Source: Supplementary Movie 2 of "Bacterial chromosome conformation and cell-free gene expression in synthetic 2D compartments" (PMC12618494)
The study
The authors trap E. coli cells in flat, semi-open microfluidic compartments, lyse them gently in place so that their chromosomes are left in the compartment, and examine chromosome shape, native DNA-bound proteins and cell-free gene expression.

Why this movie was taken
It follows MukB, part of the bacterial condensin complex MukBEF, through lysis of a single E. coli MG1655 mukB-HT cell in a large diamond-shaped compartment (100 × 70 × 1.5 µm). MukB is fused to HaloTag, encoded on the chromosome, and was labelled before lysis with the far-red dye MaP655-Halo; brighter grey means more labelled MukB. DNA is not shown. Per the methods, cells are pre-treated with lysozyme in sucrose buffer to degrade the cell wall; lysis is triggered by replacing the sucrose buffer with hypotonic lysis buffer. No proteinase is mentioned for this movie. Single grey panel of widefield fluorescence; the printed clock runs from 0:00:00 to 0:13:55, about 5 s per frame. Scale bar 5 µm.

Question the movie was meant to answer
What happens to the amount and spatial distribution of the MukB signal when the cell is lysed, and over what time?

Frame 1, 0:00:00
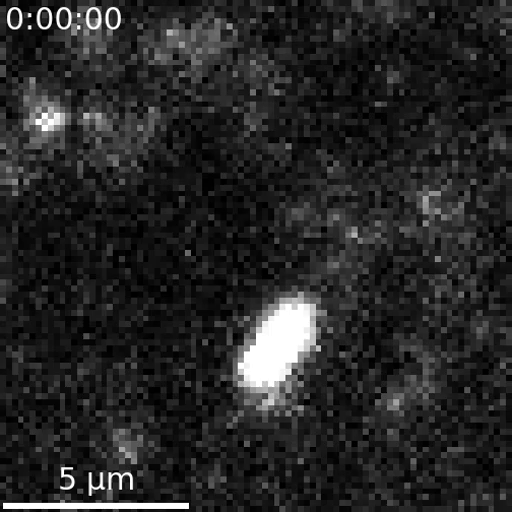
The cell is still intact and holds its labelled MukB inside a closed envelope: the signal fills a compact, short rod about 3 µm long and just over 1 µm wide, with a sharp edge. MukB is the SMC subunit of MukBEF, a dimer with ATPase heads and long coiled-coil arms. Other work shows that it works with the kleisin MukF and with MukE, using ATP to load onto DNA and organise it into long loops, probably by extrusion. In living E. coli, part of the MukB pool sits on the nucleoid, often in clusters, and the rest diffuses. The display is saturated here, so neither clusters nor the bound fraction can be read.

Lysozyme has already weakened the wall, and the sucrose buffer is what keeps turgor from bursting the membrane. Hypotonic buffer should drive water in and rupture it, diluting cytoplasmic protein, ATP and ions into a far larger compartment and freeing the chromosome from confinement and crowding. The test is whether MukB escapes with the cytoplasm or stays on the unseen DNA; free protein should leave within seconds, bound protein more slowly. The faint patches away from the cell do not change this reading; they are probably stray dye or debris stuck to the surfaces.

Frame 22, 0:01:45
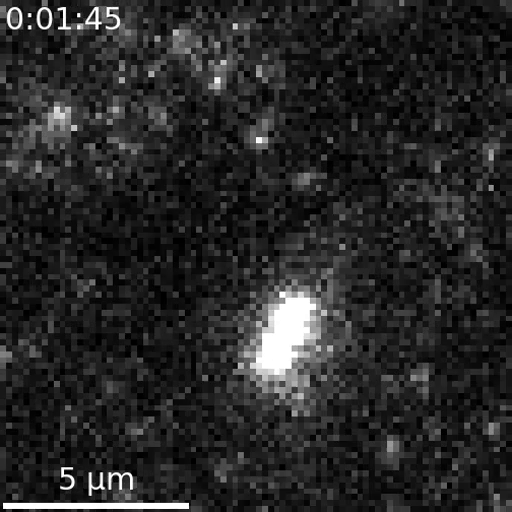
The cell still holds most of its labelled MukB, so the envelope has probably not burst during these 105 s. The signal stays a compact rod about 2.9 µm long whose outline only fluctuates. If the inner membrane had opened wide, unbound MukB, even as a large, elongated dimer, should have spread many micrometres within seconds, leaving a visibly depleted cell. Slow loss or redistribution inside could still be hidden by the saturated display.

At 1:45 a faint halo reaches roughly 1 µm around the rod, while the rod's length stays within its usual scatter. A halo this strong already came and went at 0:30-0:35 without any lasting change, so it is weak evidence that the envelope is yielding. A little MukB leaking out is possible, but a small tilt or focus shift of the wall-weakened cell would look the same. Lysis is not established here; a lasting halo with a dimming core would support it.

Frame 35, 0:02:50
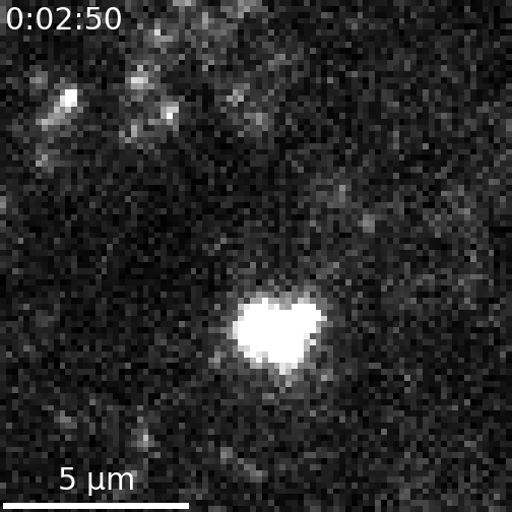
The cell has begun to give way mechanically, and MukB is moving with its contents into a bulge on one flank. From about 2:20 to 2:30 the rod's outline first grows by roughly a tenth in both length and width, as water entry in hypotonic buffer would produce, although the saturated display could exaggerate it. One flank starts to bow out at 2:35, a clear lobe projects by 2:40, and by 2:50 the lobe is larger while the rod's ends have begun to draw in, giving a heart-shaped cell. Probably the pressure has pushed the inner membrane through a gap where lysozyme has cut the peptidoglycan, and cytoplasm, perhaps with some nucleoid, is flowing into the bleb.

The lobe stays compact and sharp-edged, without a spreading cloud, which favours a membrane that still encloses the protein. Chromosome-bound MukB emerging through a tear would look similar without a DNA or membrane marker, and the saturated display could hide partial loss. The halo at 1:45 weakened over the next frames without a lasting change, so it was probably not the start of lysis.

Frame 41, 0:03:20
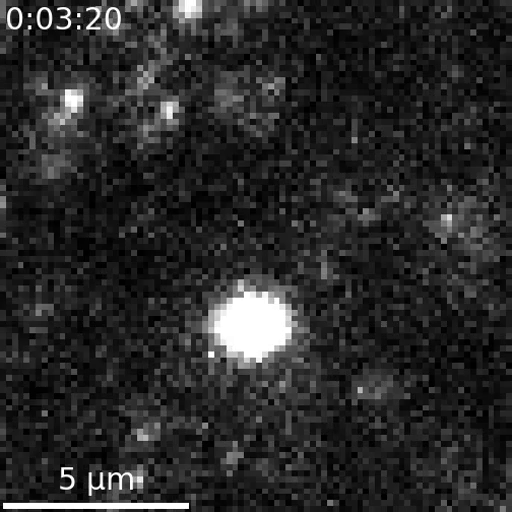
The cell has lost its rod shape and become a spheroplast-like body that still encloses most of its MukB. The heart shape smooths to a broad oval by 2:55, passes through a blunt triangle around 3:05, and is nearly round, about 2 µm across, by 3:20. A bacterium is a rod because its peptidoglycan holds it that way. Once lysozyme has cut enough of the wall, membrane tension and internal pressure should round it up, so the bulge at 2:50 was probably an early step in the inner membrane's escape from the wall.

The whole body also moves about 1 µm from its 2:30 position, toward the flank that bulged, while the patches stuck to the surface hardly move. The far end of the old rod shrinks to a point and is drawn in last. This fits cytoplasm emptying out of the rod and into the growing bleb, as if the protoplast left its wall sideways. The smooth, round outline favours an intact membrane over a chromosome spilling out. A faint fringe, strongest at 3:10, neither grows nor lasts, so lysis is not shown; saturation could still hide partial MukB loss.

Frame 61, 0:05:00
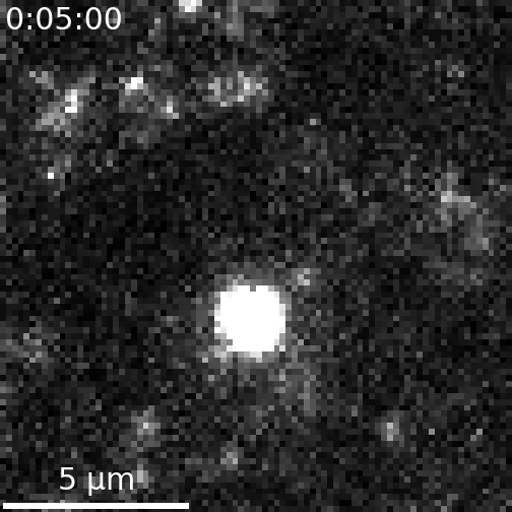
The spheroplast-like body holds most of its MukB for another 100 s, so widespread release has still not occurred. It rounds up slightly further, losing its last elongation at constant area and ending as a near circle about 1.9 µm across. This is what membrane tension should produce once the wall no longer sets the shape. It does not visibly swell, perhaps because hypotonic buffer is still replacing sucrose or the remaining envelope resists expansion; the 1.5 µm ceiling may also press on a body this wide. A fully opened cell should have lost its freely diffusing MukB by now, but a compact, MukB-coated nucleoid could also look round, and saturation hides any partial loss.

At 3:30-3:35 a small knob appears on one flank, with a faint patch beyond it at 3:35; both are gone by 3:40. They could be a brief bleb or shed vesicle, or drifting debris. Weak haze recurs around the body and is strongest at 5:00 itself. A single frame could be leakage as the membrane begins to fail or only fluctuation, and does not establish lysis.

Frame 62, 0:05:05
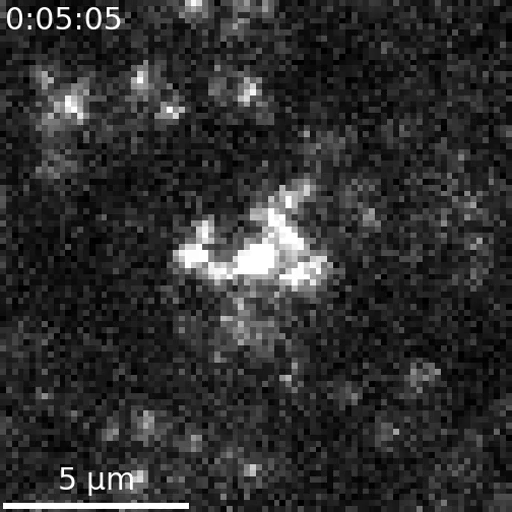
The cell has lysed: within one 5 s interval, the round, closed body bursts into an irregular, branched MukB structure about 4 µm across. This abruptness favours sudden membrane rupture under osmotic load over gradual leakage, and supports the earlier reading that the membrane was still closed at 5:00.

The MukB that stays concentrated is probably bound to the chromosome, which expands once freed from confinement and crowding. Its clumps and connecting strands lie mostly to one side of the cell's former site, centred about 2 µm away, as if the nucleoid was expelled through a local tear. A dim patch at the old site may be an envelope ghost holding residual protein, or part of the DNA carrying little MukB.

Unbound MukB should diffuse beyond this field within seconds, leaving no broad cloud, and none is seen. In living cells about half of MukBEF is chromosome-bound [PMC7163298], so a large loss is expected here, but the movie cannot show its size: the intact body was saturated, and spreading brings hidden signal back into range. Without a DNA marker, MukB aggregates or membrane fragments remain possible, although in the study's two-colour movie labelled MukB overlies stained chromosomes of similar size.

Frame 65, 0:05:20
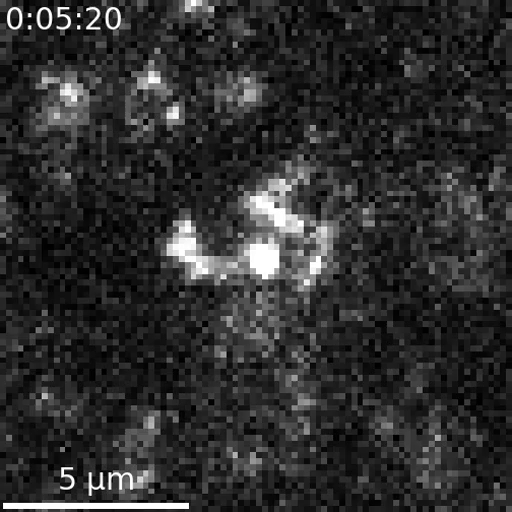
The released chromosome is probably relaxing and carrying its bound MukB with it: the burst is over, and the slower change now is opening of the structure. Over 15 s the MukB pattern spreads only modestly, from about 4.2 to 4.6 µm across. Its clumps draw apart, the bridges between them dim, and one side clump thins into an arc. The strands shift and bend between frames, as a flexible, thermally agitated polymer would.

Enough MukB stays in these strands to rule out complete release with the cytoplasm. Freely diffusing dimers would have left long ago, so the remainder is bound or trapped, presumably on DNA. The strands' dimming, together with a fall of roughly a tenth in the structure's total signal, could mean unbinding of the weakest-held MukB, thinning of the DNA, or movement out of focus.

The central mass tightens to a saturated focus about 0.9 µm wide. It may be chromosome still condensed, a MukB cluster or aggregate, or an envelope remnant. The patch at the cell's old site flickers and weakens slightly, so residual protein may be leaving it.

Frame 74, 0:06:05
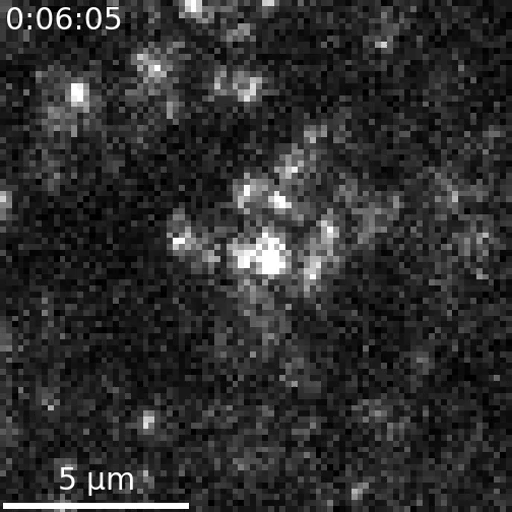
The released chromosome has probably finished most of its fast expansion, and its MukB is now redistributing into foci more than leaving. Over 45 s the structure stays about 4.5 µm across, but its continuous strands give way to separate foci. The bridge to the outlying clump is already faint by 5:30, and that clump then dims markedly. A bar of signal on another side splits into two foci with a weak strand trailing outward.

The total signal over the structure falls only by about a twentieth, so most of the local dimming fits strands spreading, thinning or leaving focus, with perhaps some slow unbinding. Saturation of the brightest parts hides some further loss. The patches on the surface keep their brightness, which argues against bleaching. The foci shift by less than about 1 µm and keep their rough arrangement, as if tethered to one polymer, or stuck to the surface.

The central focus lasts longest and gains a side lobe, so MukB there may be more densely loaded or aggregated. Haze persists at the cell's old site, weaker than just after the burst, so some protein, or thinly loaded DNA, remains there.

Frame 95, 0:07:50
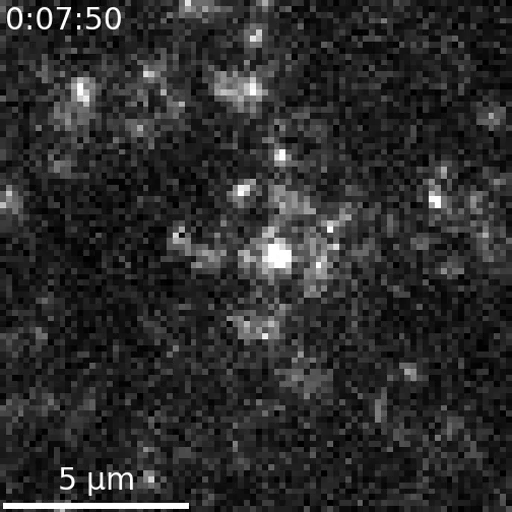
The released chromosome has probably reached a relaxed state, and its remaining MukB is leaving slowly and unevenly. The structure stays about 4.5-5 µm across, with most foci in a similar arrangement. The foci jitter, merge and flicker, as a tethered polymer moving in and out of focus might: the side arc carries two strong foci around 7:00, still has one at 7:40, and looks faint at 7:50, a change too abrupt for gradual unbinding.

The slower trend is more telling. Total displayed MukB is now about 70% of its level in the first 15 s after rupture, while the surface patches have not faded, so bleaching does not explain the loss. The true fall is probably larger, because the brightest parts were saturated early on.

Retention is nevertheless striking 165 s after rupture. In living cells a bound MukBEF complex stays on the chromosome for about 65 s [PMC7163298]; unbinding at that rate without reloading would leave under a tenth. Turnover drops sharply when MukB's ATP hydrolysis is impaired [PMC4738335], so dilution of ATP at lysis may have stalled complexes on DNA, but aggregation would also keep the central focus bright. Haze near the cell's old site fluctuates without a clear trend.

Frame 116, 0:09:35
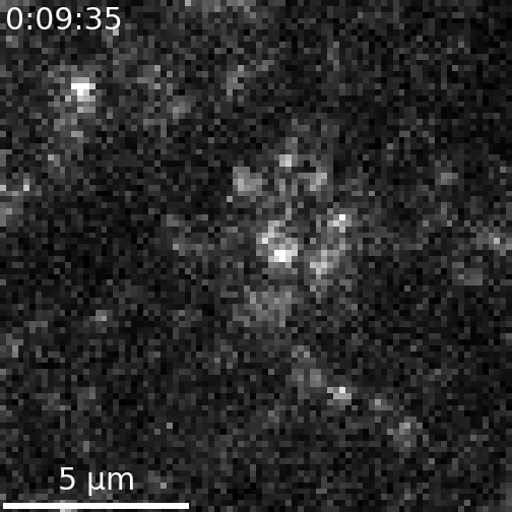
The released chromosome keeps its relaxed extent and most of its MukB-marked layout, and little of its dimming in this interval can be firmly read as MukB leaving. The main group of foci remains about 4-5 µm across. The outlying arm nearest the cell's far flank fades abruptly around 8:00-8:05 and one arc focus weakens, which could be local unbinding or DNA moving out of focus.

The whole pattern blurs around 8:40-8:50, and the patches on the surface blur in the same frames, so this is loss of focus, not biology. Several foci then return near their former positions by 9:20. The surface patches end roughly a fifth dimmer on average, at least as much as the structure does over the same time, although the brightest of them hardly fades. Focus or bleaching could therefore account for the interval's net loss.

The central focus is a compact, saturated spot at 9:30 and an uneven pair of weaker spots at 9:35. A change within one frame is flicker or rearrangement rather than steady unloading of a dense cluster. MukB still marks the structure 270 s after rupture, which points to a long-lived bound or trapped fraction. The faint chain of spots beyond it could be an extended DNA strand or unrelated material.

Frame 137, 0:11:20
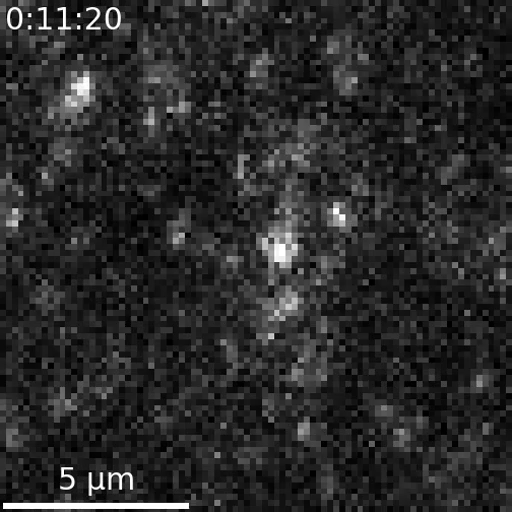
The released chromosome probably keeps its relaxed extent, while the MukB marking it stays strongest at one persistent site. The central focus is compact by 9:50 and remains the brightest spot through 11:20, shifting by no more than a few tenths of a micrometre. It blurs only at 10:20-10:25, when the rest of the structure and, more mildly, the surface patches also soften, so that dip is probably focus. Such steadiness fits a dense MukB cluster on anchored DNA or an aggregate stuck to the surface.

Around it, the foci behave more like a mobile polymer. The flank pair dims at 10:10, partly recovers by 10:30 after the blur, and ends as one distinct focus at 11:20, while the group on another side blurs into weak haze. Chain motion and focus explain the flicker.

The total signal falls early in the interval and is then nearly level from about 10:00, at a little over half its value just after rupture, so net unloading has become too slow to see. The outer chain of spots breaks up by 9:50, so it was probably not a stable DNA strand. Retained MukB remains visible 375 s after rupture, consistent with a long-lived bound or trapped fraction.

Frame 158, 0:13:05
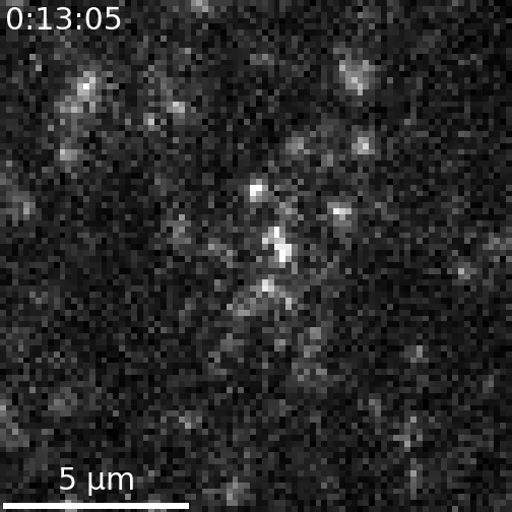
The released chromosome has probably settled into a slow, near-steady state, with a MukB fraction still bound or trapped 480 s after rupture and no clear further loss over these 105 s. The total signal is level within error. The central focus persists throughout, narrowing into an elongated pair of spots by 13:05. On the flank, a focus weakens from about 12:10, is lost around 12:35 and is back at almost the same place by 12:50. On the opposite side, a compact focus about 1.7 µm from the centre sharpens at 12:10, disappears in the same frames, then returns.

The patches on the surface blur together with these foci at 12:30-12:40, so the disappearance is mainly a focus lapse, not MukB leaving and rebinding. Free MukB should in any case be too dilute by now for much rebinding.

The brightest foci keep their positions within a few tenths of a micrometre, and what slow shift there is matches that of the surface patches. A free coil this size would be expected to wander micrometres in minutes, so the chromosome is probably anchored, by sticking to the surface or to an envelope remnant. Weaker strands between and beyond the foci keep rearranging. Similarly bright spots elsewhere make the faint outer edge of the structure uncertain.

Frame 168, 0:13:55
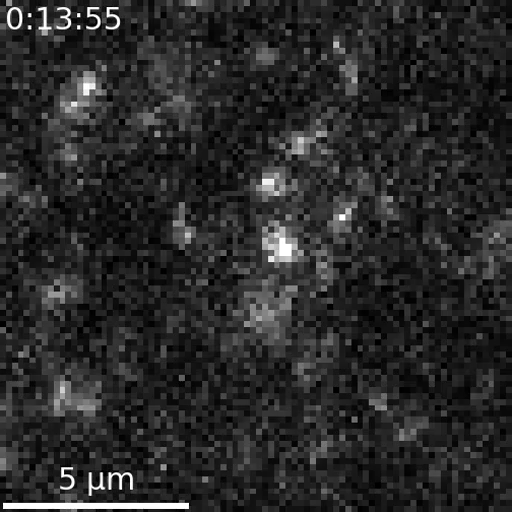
The released chromosome probably remains relaxed and anchored, still carrying a bound or trapped MukB fraction 530 s after rupture, with no clear net loss over these 50 s. The central focus changes shape but persists. A focus about 1.7 µm away vanishes into weak haze at 13:10-13:25 while the flank focus stays sharp, then returns by 13:35, ending about 0.4 µm from its earlier position. Because its neighbours do not blur and no reservoir of free MukB remains, this return favours a tethered DNA segment moving through focus over a focus lapse or rebinding. Distinct spots on the opposite side blur into a haze about 1 µm wide by 13:15 and stay that way, perhaps as a more mobile or out-of-focus part of the chain.

Overall, MukB probably leaves in two phases: an escape of unbound protein at the 5 s rupture, expected but not measurable here, then a slow loss over the next few minutes that levels off from about 10:00. About half of the signal displayed just after rupture remains, probably an overestimate because the brightest parts were saturated then. Saturation before lysis prevents measuring the fraction of the cell's MukB retained, and without a DNA marker or a dedicated bleaching control, neither DNA binding nor the unbinding rate is established.

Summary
MukBEF uses ATP to load onto the *E. coli* chromosome and organise it into loops, while unbound MukB diffuses in the cytoplasm. Lysis tests which MukB stays behind. Until about 2:30 the cell remained a rod full of MukB, widening slightly at the end. From 2:35 it bulged on one flank, and by 3:20 its contents had moved about 1 µm toward that flank and become a rounded, spheroplast-like body, probably because lysozyme-cut peptidoglycan no longer set its shape. It stayed compact through 5:00, then burst within one 5 s interval (5:05), probably when osmotic load ruptured the membrane. A branched MukB structure about 4 µm across appeared beside the old cell site, probably marking the expelled, expanding chromosome. It opened slightly to about 4.6 µm by 5:20, and its strands broke into foci. The total signal fell to about 70% of its post-rupture level by 7:50 and about 55% by 10:00, then stayed nearly level. At 13:55 a central focus and a few weaker, rearranging foci remained.

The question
The movie answers partly. Distribution is clear: MukB goes from one compact body (0:00, 3:20, 5:00) to a branched pattern within 5 s (5:05, 5:20), then to sparse foci (9:35, 13:55). Amount is answered only in part. The loss at rupture cannot be read, because the intact cell was saturated; a large one is expected, since only about half of MukBEF is chromosome-bound in living cells [PMC7163298]. After rupture, the loss to 7:50 is probably real, because patches on the surface kept their brightness meanwhile. From 7:50 to 10:00 those patches dimmed about as much as the structure, so focus or bleaching could explain that part. About half the displayed post-rupture signal remains at 530 s, probably an overestimate because of early saturation. Whole-field focus lapses near 8:45 and 12:35, and probably 10:20, caused several apparent disappearances. Without a DNA marker, chromosome binding is inferred, though in the study's two-colour movie MukB overlies stained DNA. One cell cannot show how typical this timing is.

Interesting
1. The cell rounded up more than 100 s before bursting, and the round body did not visibly swell. Wall failure and membrane rupture may be separate steps, the second set by sucrose exchange or residual envelope strength. The study's RNA polymerase lysis movie supports this: many rods round up, then open after seconds to minutes, and a few stay round to the end. The cause of the delay is uncertain. Membrane dye, a buffer tracer and varied exchange rates would test this.

2. Retained MukB far outlasts its residence time of about 65 s on DNA in living cells [PMC7163298]. Loss of ATP may stall complexes on DNA, since impaired hydrolysis greatly slows turnover [PMC4738335]; aggregation or sticking to the surface, especially at the persistent central focus, could also explain it. Long retention is clear; confidence in any cause is low. DNA and MukF co-imaging, added ATP, an ATP-hydrolysis mutant and DNase would separate them.

3. The structure appeared mostly to one side, centred about 2 µm from the cell's site, where haze lingered to 13:55, and then stayed fixed relative to the surface. The nucleoid may have left through a local tear, leaving an envelope ghost and remaining anchored. Sideways displacement and anchoring are well supported; the tear and ghost are moderately likely, though flow could contribute and the haze could be thinly loaded DNA. Fast membrane and DNA imaging with varied flow direction would test this.

